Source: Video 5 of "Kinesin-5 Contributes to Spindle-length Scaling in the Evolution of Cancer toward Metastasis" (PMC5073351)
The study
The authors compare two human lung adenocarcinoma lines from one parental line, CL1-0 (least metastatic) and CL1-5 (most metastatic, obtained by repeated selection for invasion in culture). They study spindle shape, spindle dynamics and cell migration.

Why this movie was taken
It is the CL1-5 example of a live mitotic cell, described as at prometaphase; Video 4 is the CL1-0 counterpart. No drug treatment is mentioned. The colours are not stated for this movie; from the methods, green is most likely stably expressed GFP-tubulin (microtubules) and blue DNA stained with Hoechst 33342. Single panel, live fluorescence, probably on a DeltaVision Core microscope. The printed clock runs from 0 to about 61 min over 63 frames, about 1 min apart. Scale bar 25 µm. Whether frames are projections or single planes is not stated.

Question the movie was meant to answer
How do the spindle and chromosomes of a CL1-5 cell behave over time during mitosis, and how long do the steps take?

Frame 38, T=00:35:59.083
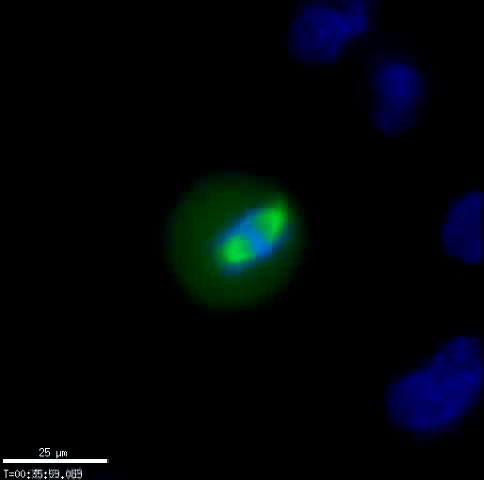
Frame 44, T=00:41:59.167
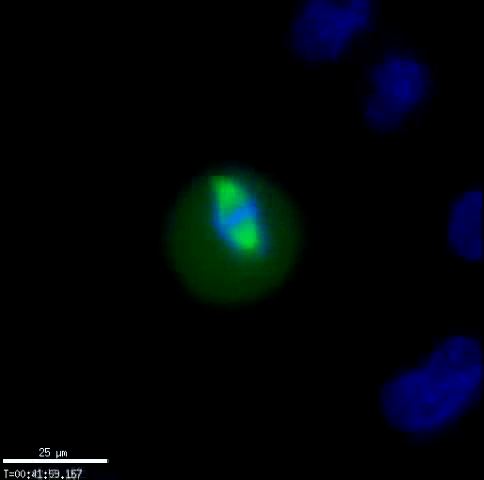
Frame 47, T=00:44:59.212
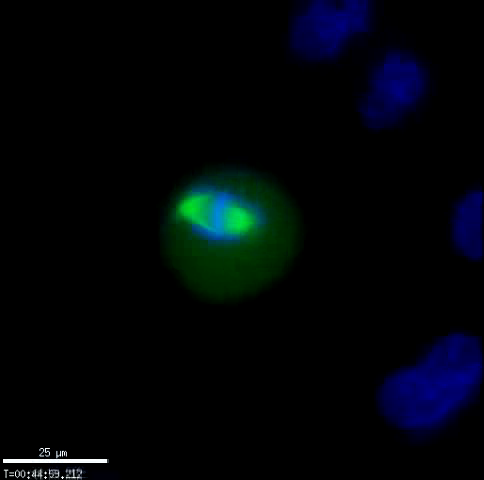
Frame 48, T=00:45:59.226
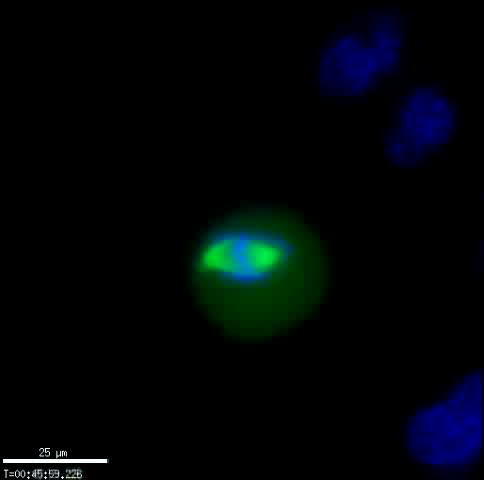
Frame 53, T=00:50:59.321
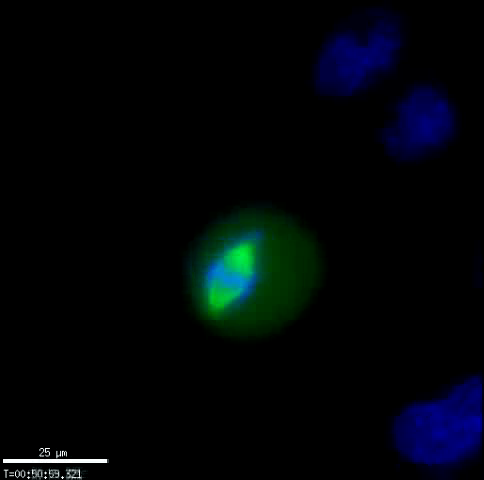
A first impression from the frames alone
The leading pole tapers to a tip that bends forward, in the direction of turning. Seen by eye in several frames (38–39, 43–45, 50–52, 55, 63): GFP-tubulin at the outer pole narrows to a point that leans off the spindle axis, mostly toward where the pole goes next. The inner pole stays blunter. Known: microtubules under cortical pulling tend to be drawn out toward the force, whereas a dragged aster should trail. Inference: a forward bend favours pulling from ahead of the pole over passive carriage by a rolling cell or drag from behind. It is evidence on the driving force that the notes do not use.

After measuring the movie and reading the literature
Turning cancer-cell spindle has a forward-bent outer tip
In the one dividing lung-cancer cell filmed, the spindle end nearest the cell edge leans up to about 1 µm forward while the spindle makes a full turn, but the lean does not predict how far it turns next, so what bends it is unknown.

This is one CL1-5 cell and one turning event, and no experiment here can show the force. Separating the causes would need a cell that turns the other way, an astral marker, STLC and dynein inhibition; none is in the files.

What is seen: the long spindle lies off-centre and from frame 36 turns about 390° counter-clockwise in 24 forward and 3 backward steps, one pole near the cell edge. That pole's tip leans forward by more than 0.6 px in 26 of 27 frames after background subtraction (23 of 27 without), by about 0.9 µm in frames 37-52 and 0.4 µm later. Before turning the mean is about zero, and the inner pole shows no consistent lean. Straight synthetic spindles and mirrored spindles on the real background give about zero, and imposed bends are recovered. The weakness is that the lean sits in faint outermost tubulin: at a high threshold it shrinks in frames 38-52 and reverses in 53-63. The early part is firm, the late part is not. The pointed shape was there before turning.

What is not shown: pulling. The reader's own test fails. The lean does not predict the next turn (rho 0.07; nothing at lags up to four minutes), and it stays forward before all three backward steps. A rise in lean may precede a larger turn (rho 0.33, p 0.07), which favours pulling but is not significant. Because turning is almost all one way, any constant lean counts as forward.

My preferred alternative, oblique pressing on the cortex, is not shown either. It predicts the sign, because the radius at the tip lies 10-28° behind the axis, and across the whole series the bend is larger when the tip is closer to the edge (circular-shift p 0.03). But inside the turning phase that relation loses significance (p 0.28), vanishes minute to minute, and the bend does not grow with obliquity. I lowered it to 45%, against 30% for pulling and 20% for a fixed asymmetry.

The paper already reports bent CL1-5 spindles at the periphery in 39% of fixed cells, reduced by STLC, and its fixed-cell movies and Fig. 1C show bent tips. Fig. S4 and Fig. 4 add nothing on turning. The CL1-0 cell, n=1, has no stable lean. What remains new is narrow: a live time course, in one cell, of a bend at the cortical pole that appears with turning and leans with it.

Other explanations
1. Cortical pulling from ahead (about 30%). For: forward sign in 26/27 frames, outer pole only, starts with turning; a weak tendency for increases in bend to precede larger turns (rho 0.33, p 0.07); cortical NuMA can rotate human spindles (PMC6037482). Against: no prediction of the next turn at any lag; lean persists before 3/3 backward steps and in slow steps; the main jump (frame 38) comes after the first large turn (36 to 37). Forces changing faster than 1 min are not excluded.
2. Fixed asymmetry or a tilted, twisted spindle in projection (about 20%). For: turning is one-way in 24/27 steps, so 'forward' and 'constant in the spindle frame' cannot be separated; 2/2 fixed CL1-5 spindles viewed have bent tips. Against: absent in frames 31-36.
3. Background slope or compression artefact (about 5%). Against: controls in checks. For: late-frame sign depends on threshold.
4. Trailing aster dragged from behind: wrong sign. Rolling cell: outline too smooth to test; carriage of an already bent spindle remains possible.

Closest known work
PMC5073351 (opened; source, nearest): bent CL1-5 spindles at the periphery, reduced by STLC. Same shape and line. Left as new: one live time course in which the bend is at the cortical pole only, leans with the turn and is absent before it.
PMC6028548 (opened, passages): Kif18b-null HeLa spindles rock and move near the cortex, attributed to longer astral microtubules. Oscillatory; no tip bend in the passages read.
PMC6037482 (opened, passages): repositioned cortical NuMA rotates spindles about 90°. Shows pulling can rotate; no tip bend in the passages read.
PMC3375304 (opened, passages): model of astral microtubules bent against the cell edge, with stable off-centre spindles; no spindle-tip bend.
PMC5584168 (opened, passages): she1 yeast spindles bend without dynein, so a bend is not by itself evidence of pulling.
PMC6599018 (opened, no matching passages).
PMC3865054 (LGN and spindle rotation; not in the open collection).
PMC9235856 (title and abstract opening only).

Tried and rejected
- Binary-mask tip measure suggested both poles bend forward (S shape). Not kept: the intensity-weighted measure with controls gives no consistent inner-pole bend. The disagreement shows method dependence.
- Bend predicts next or previous turn: none; change in bend vs next turn weak, p 0.07-0.11.
- Bend grows with obliquity, as simple compression predicts: no.
- Bend follows gap minute to minute: no.
- Bend towards nearest cortex: wrong sign in 24/26.
- Fixed image direction: mean image-frame vector 0.73 px against mean size 2.2 px.
- Background slope: null -0.3 px.
- Cell rolling by outline: uninformative.
- Field jumps at frames 48, 55 and 62 move position only.

